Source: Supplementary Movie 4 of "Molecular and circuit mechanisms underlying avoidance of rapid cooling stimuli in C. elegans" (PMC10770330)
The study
The authors cool worms at controlled rates within their physiological temperature range, record their movement, and image individual neurons with calcium sensors to study which cells and circuits are involved.

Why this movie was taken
It is the rapid-cooling recording of ASH, a head sensory neuron, in a wild-type day 1 worm raised at 20.5 °C; a companion movie uses slow cooling. The worm is glued to an agar pad in buffer on a Peltier temperature stage and filmed through a 40x objective. ASH expresses the calcium sensor GCaMP6f (brighter when calcium rises); the display runs from green to magenta and orange, but no colour key is given. An arrow labels ASH. The clock (min:s:ms) runs for about 50 s, with images taken every 0.33 s. Yellow text gives the current cooling rate. The inset plots temperature against time: 20.5 °C for about 5 s, a fall at 2.7 °C/s to about 15 °C, then a hold. No scale bar is given.

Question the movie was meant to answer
Does the calcium signal in ASH change when temperature changes rapidly, and if so, when and how?

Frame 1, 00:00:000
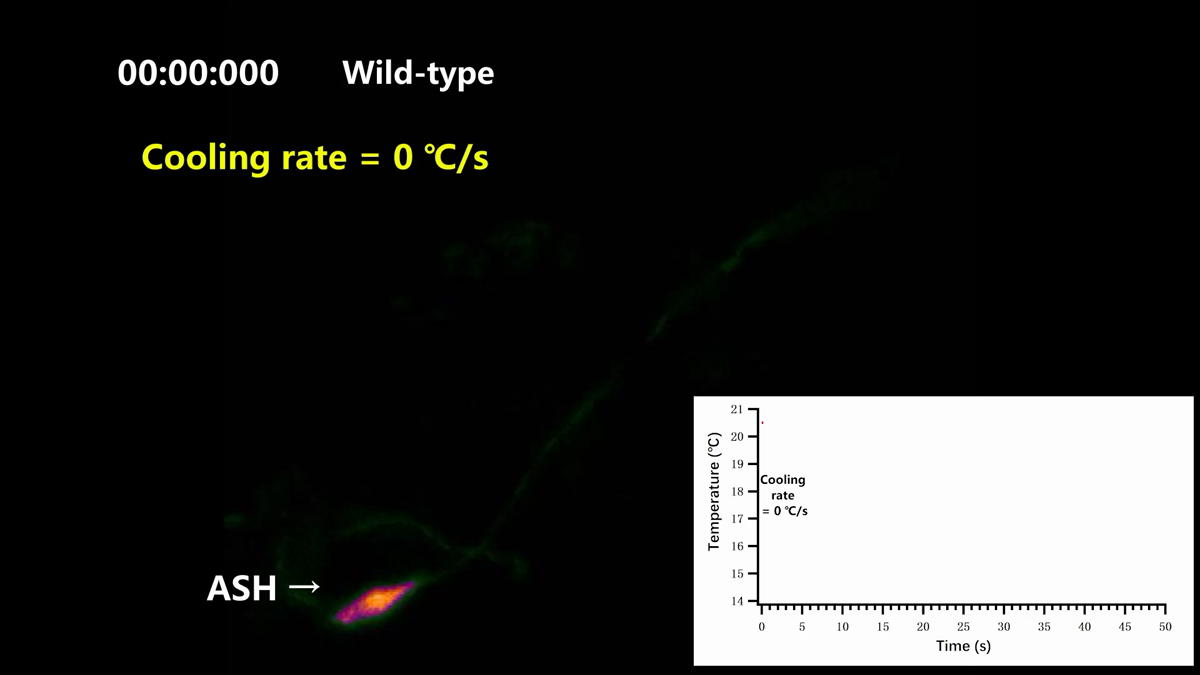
ASH is one of the paired amphid sensory neurons in the worm's head. From its cell body a dendrite runs to the nose tip and ends in a cilium, while an axon enters the nerve ring. In other work ASH acts as a polymodal nociceptor: harsh touch, high osmolarity and repellent chemicals open channels in the cilium, including the TRPV subunits OSM-9 and OCR-2. Depolarisation then admits calcium through voltage-gated channels, and glutamate release onto interneurons such as AVA promotes reversal.

Here the experiment asks whether rapid cooling within the physiological range also raises calcium in ASH, and whether any rise follows the falling temperature or the cold level reached. A response would not by itself show that ASH senses cooling directly, since other neurons could drive it.

At this moment ASH is at its cultivation temperature, 20.5 °C, with no cooling applied. GCaMP6f is strongest in the spindle-shaped cell body, especially its centre, where the cell is thickest and holds most sensor. A long, faint process, probably the dendrite, runs away from it, and dim curved processes nearby are probably axons in the nerve ring. This is the pre-stimulus reference; one frame cannot reveal absolute calcium or whether the baseline is steady.

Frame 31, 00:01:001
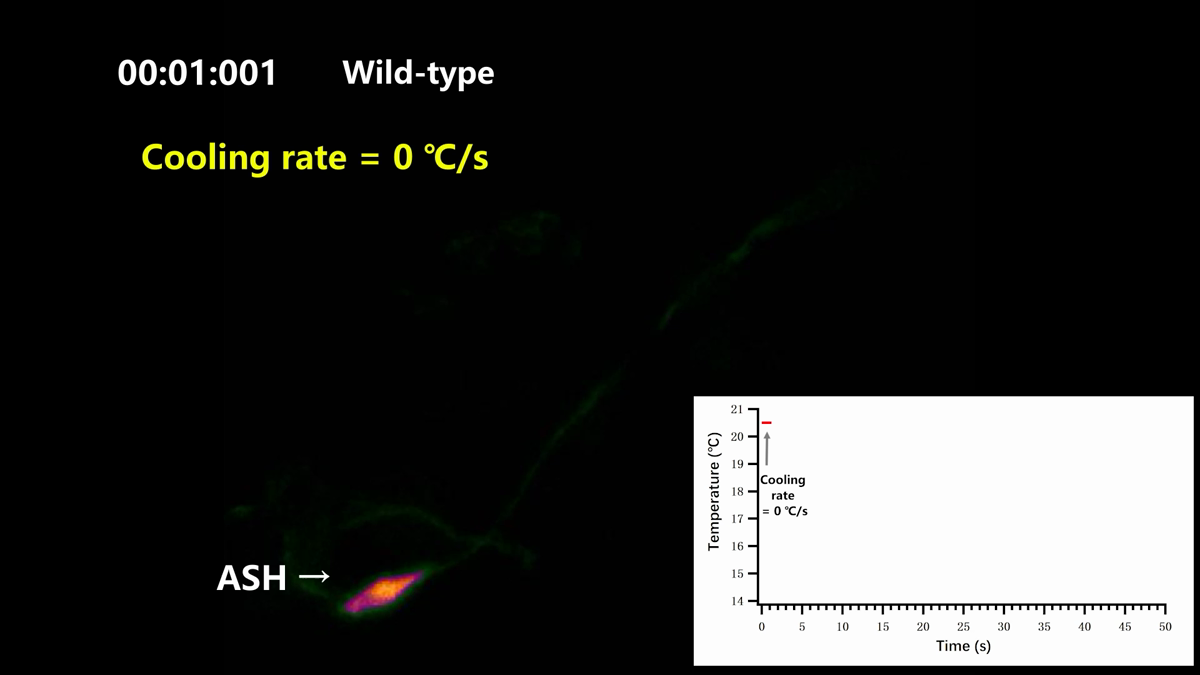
ASH stays near its resting calcium level through this first second. The stage is still at 20.5 °C with no cooling, and GCaMP6f shows no clear rise or fall in the cell body, nor any brightening along the probable dendrite. The signal strength is therefore a resting level that reflects both sensor abundance and basal calcium, and need not mean that the neuron is active. The excitation light and the glue have not visibly triggered a transient in this interval, which matters because in other work ASH responds to harsh touch and, with other amphid neurons, contributes to avoidance of ultraviolet light (PMC12135013). One second is too short to rule out slower spontaneous fluctuations.

The cell body and nearby processes slide together toward the far end of the dendrite, without bending or changing shape. This is probably passive settling of the glued head or the pad, though a slow pull by head muscle cannot be excluded. With no matching change in GCaMP6f, the movement is not evidence of an ASH response.

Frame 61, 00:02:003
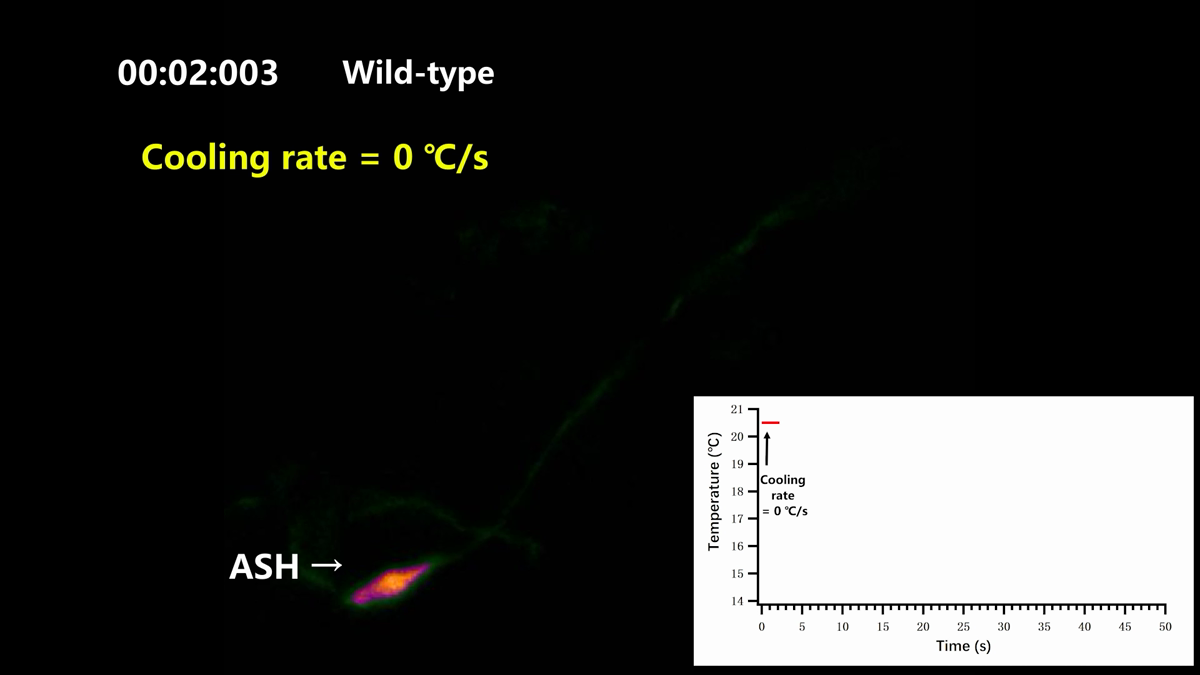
ASH is still at rest after two seconds at its cultivation temperature: GCaMP6f in the centre of the cell body stays at about the same level, with no brightening of the dendrite or nerve-ring processes, and the whole-cell signal is at most a few per cent lower than at the start. Calcium entry through resting channels is probably being balanced by pumps and exchangers that clear it. The longer quiet period makes it less likely that the start of illumination evoked a fast response, although a slower one remains possible.

The cell body, dendrite and neighbouring processes keep moving together in the same direction, with little change in their relative positions. That fits the whole head sliding with the pad or stage. The neuron keeps its shape as it moves and its calcium does not rise, so there is no sign that the movement is mechanically exciting ASH.

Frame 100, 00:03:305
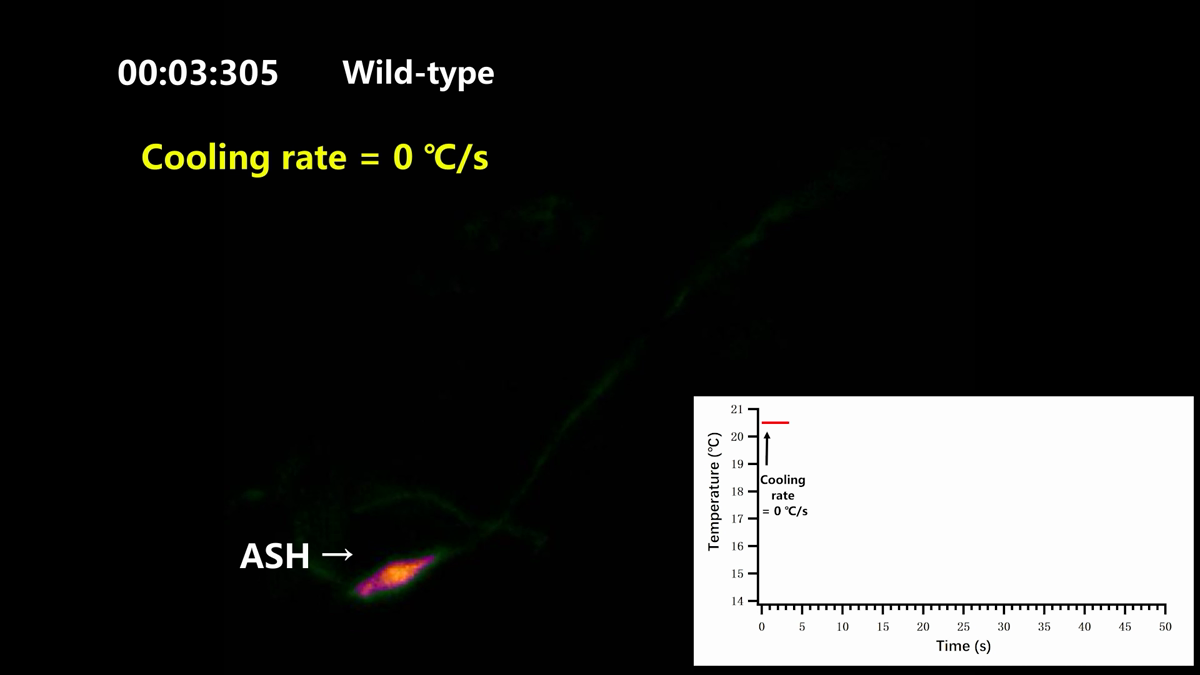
ASH remains at rest at 20.5 °C, with no calcium event before cooling. GCaMP6f at the centre of the cell body varies only slightly from moment to moment, and neither the dendrite nor the nerve-ring processes brighten. ASH calcium transients evoked by noxious stimuli in other work usually last seconds, so sampling every 0.33 s should have caught one of ordinary size. The neuron therefore has a usable baseline, but not a perfectly flat one: the whole-cell signal slips by about 5% from its starting value on the display scale, and the outer dendrite becomes fainter. ASH in the companion slow-cooling worm dims at nearly the same rate while still warm, so this is probably bleaching or a slight focus change and not falling calcium. It would hide a very small rise, not a large one.

The cell body and its processes still drift together in the direction of the dendrite without deforming, and ASH shows no calcium response to this movement.

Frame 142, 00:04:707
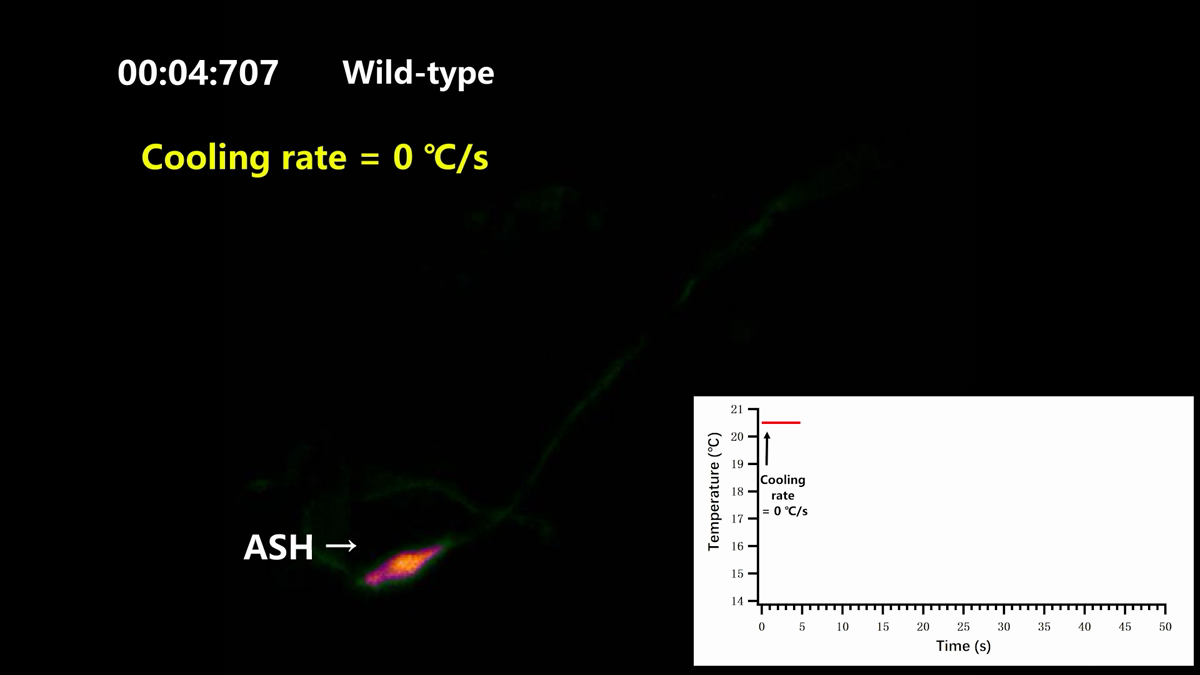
ASH reaches the end of its warm baseline still at rest. GCaMP6f at the centre of the cell body only flickers around its earlier level, the thinner ends go on dimming very slowly, and neither the dendrite nor the nerve-ring processes brighten. In this worm, then, a steady 20.5 °C evokes no visible calcium transient in ASH over almost five seconds, and the neuron shows no sign of activity building before the temperature falls. The cell body and processes continue their slow shared drift, which may be carrying parts of the neuron slightly out of focus.

The coming fall of about 5.5 °C will last only about two seconds, so a response to falling temperature and one to the cold level reached may overlap; how long any rise outlasts the fall will help separate them. GCaMP6f itself binds calcium less tightly at 20 °C than at 37 °C (PMC5138832), so cooling should if anything dim the sensor slightly at a given calcium level. A clear brightening would therefore be hard to explain as a direct temperature effect, though a focus shift could still change the signal a little.

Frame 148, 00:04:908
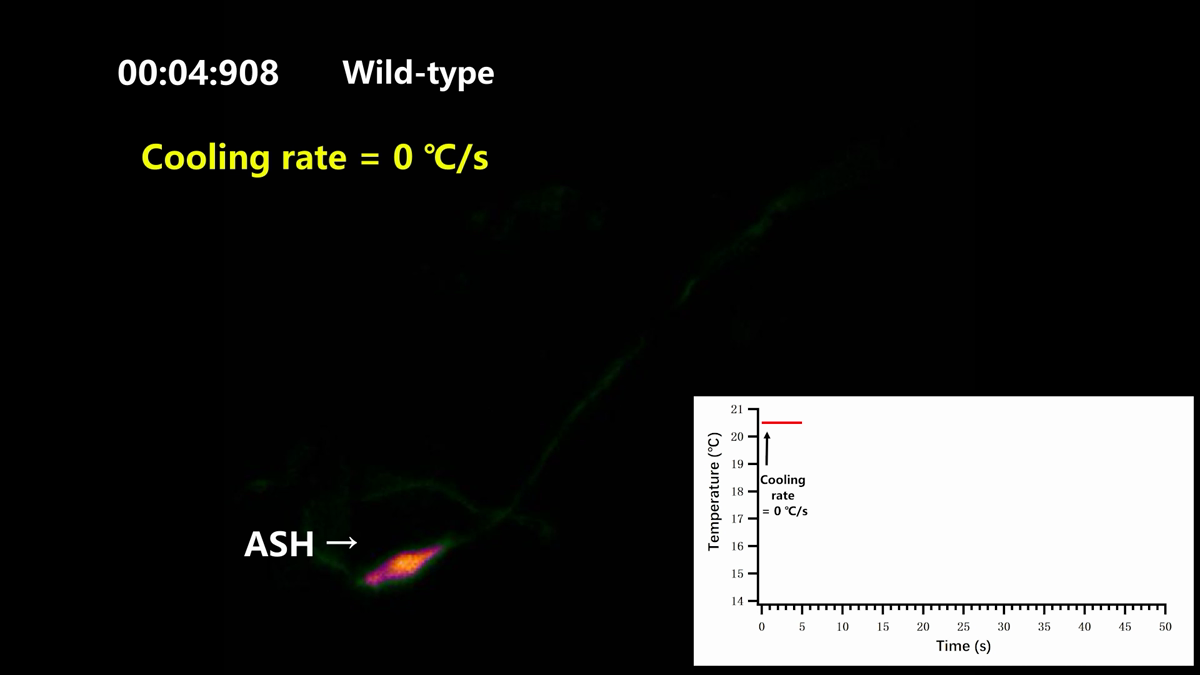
ASH is still at rest at 20.5 °C, on the threshold of the cooling step. GCaMP6f keeps the same level and central pattern in the cell body, and the dendrite and nerve-ring processes stay as faint as before. The 0.2 s that passed is shorter than the 0.33 s between acquired images, so this may be the same measurement shown again, and it adds little independent evidence that the baseline is stable.

What it does give is a reference taken right before the temperature begins to fall. ASH shows no calcium rise in anticipation of the step, so a clear rise that starts once cooling is under way would be hard to put down to activity already in progress. With this sampling, the onset of such a rise can be timed only to about a third of a second, during which the stage would cool by roughly 0.9 °C.

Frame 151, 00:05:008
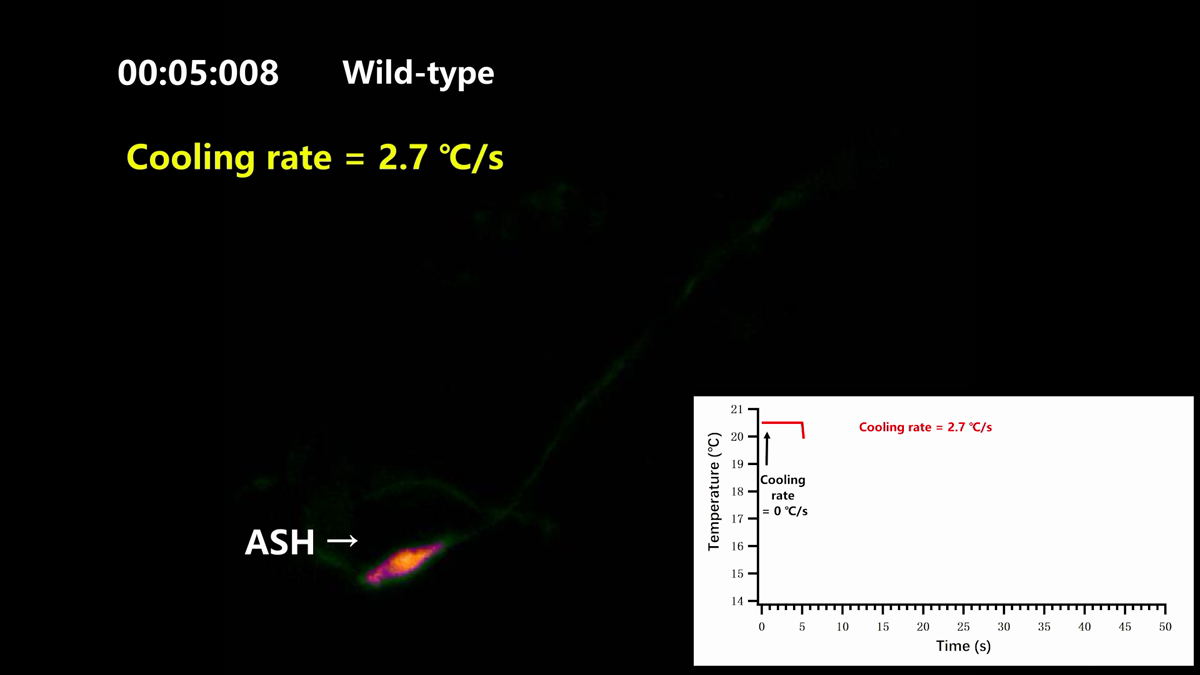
ASH has just begun to be cooled but has not yet visibly responded. The stage is now falling at 2.7 °C/s and the inset trace has dropped to about 20 °C, while GCaMP6f in the cell body stays within its earlier flicker and the dendrite and nerve-ring processes remain faint.

This does not yet count against cold sensitivity. A fresh image is shown here, but only about 0.1 s of cooling has passed. The worm's tissue probably also lags the stage, as heat must leave through the agar pad. Any response then needs time for channels to open, directly in ASH or in neurons that drive it, for calcium to build up in the cell body, and for GCaMP6f to bind it. If ASH responds to the rate of cooling, its calcium could begin to rise during the two seconds of falling temperature, or somewhat later if any of these steps is slow.

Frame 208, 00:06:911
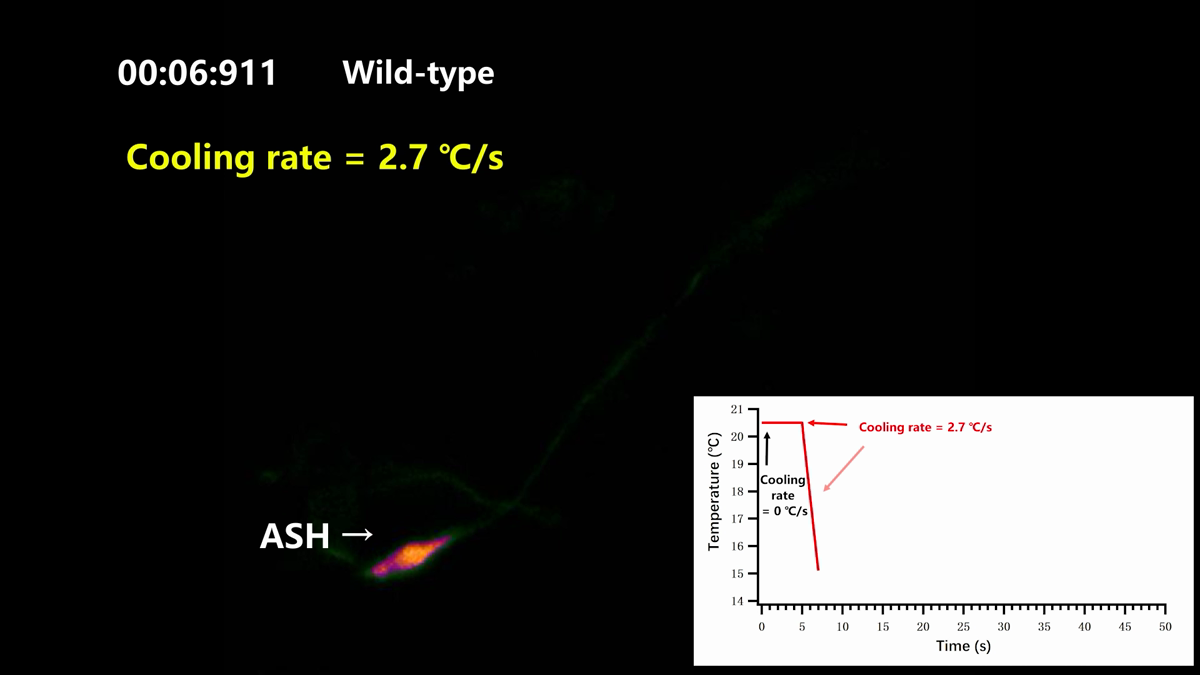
ASH has gone through nearly the whole temperature fall, from about 20 to just above 15 °C, without a clear calcium transient. The centre of the cell body looks at most slightly brighter, no more than its earlier flicker, the whole-cell signal is still at the bottom of its slow warm decline, and the dendrite and nerve-ring processes stay faint. About six images were taken during these two seconds, so a large, prompt calcium rise should have been caught. Cooling through this range has also not visibly brightened GCaMP6f by itself.

The lack of a rise argues against strong calcium entry at the onset of cooling. Heat leaving through the pad could make the tissue lag behind the stage, and slow signalling inside ASH or input from other neurons could add delay. ASH may also need a larger accumulated drop, or may not respond. The small shared drift continues without a matching calcium change.

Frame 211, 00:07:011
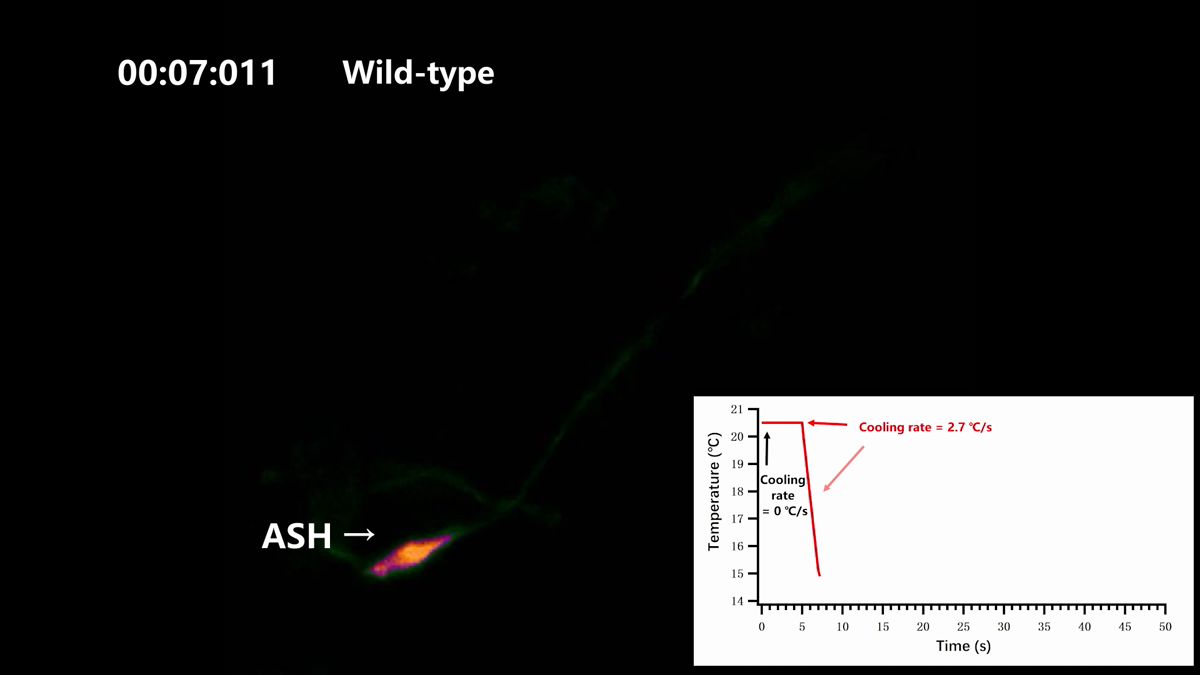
ASH calcium begins to rise as the stage reaches about 15 °C, two seconds after cooling started. In the newest image the whole cell body is about 5% brighter on the display scale than in the one before, against an ordinary flicker of about 1%, and its bright centre extends further along the cell. The dendrite and nerve-ring processes have barely changed, so this is a small first step, but it reverses the slow decline that ran through the warm baseline and the ramp.

The cooling-rate label has gone, yet the temperature trace is still heading down, so ASH starts to respond while the stage is still cooling, after most of the drop has accumulated. Tissue lag, a need for a larger drop, slow signalling inside ASH or input from other neurons could each set this delay. How calcium behaves once the stage settles will help separate a response to the change from one to the cold, although adaptation to steady cold could look like the former.

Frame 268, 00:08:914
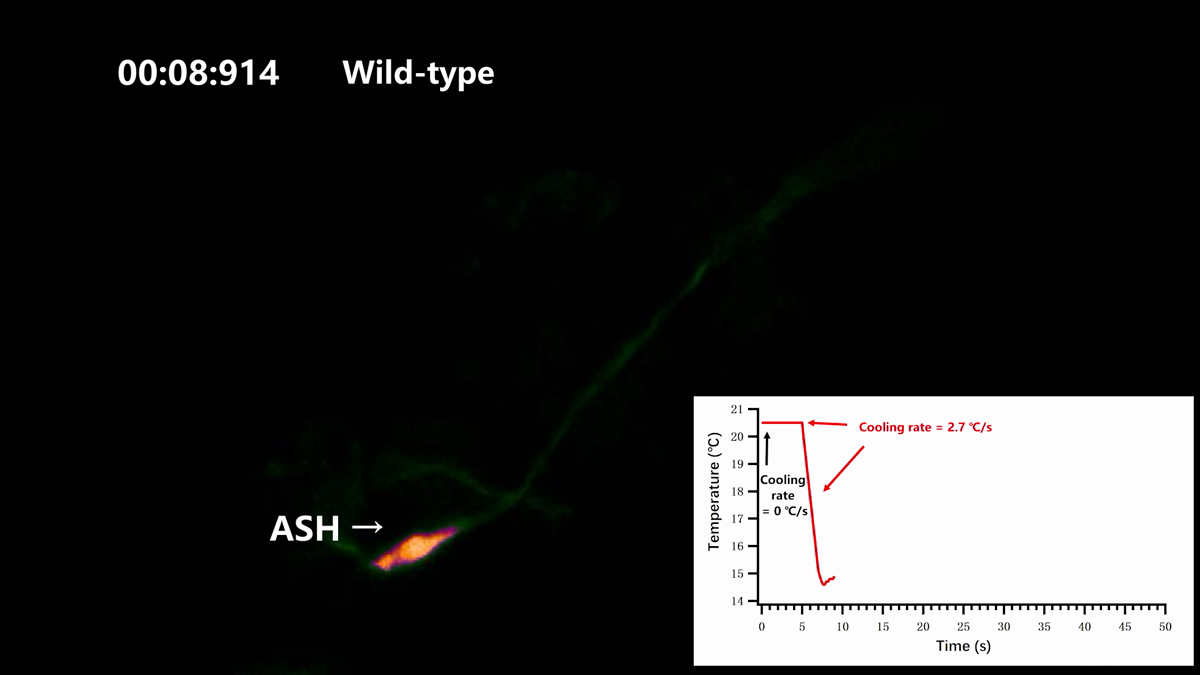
ASH now shows a strong calcium rise, building steadily in every image over the past two seconds. GCaMP6f increases through the whole cell body, by roughly a quarter on the display scale since the end of the labelled ramp. The dendrite near the cell and the nerve-ring processes brighten by about 40 to 50% over their level during the fall, so calcium is probably rising in the neurites too, though a small focus shift could contribute.

The stage fell on to about 14.6 °C, reached about 0.7 s after the labelled ramp ended, and has rewarmed slightly since. GCaMP6f climbs through both the last of the fall and the rewarming, so a direct temperature effect on the sensor is a poor explanation. The slow climb suggests calcium entry outpacing clearance, probably through voltage-gated channels after depolarisation; in other work, ASH cell-body transients require the L-type channel EGL-19 (PMC2996360). Delayed signalling from the fall, tissue lag, the cold itself or input from other neurons could all drive it.

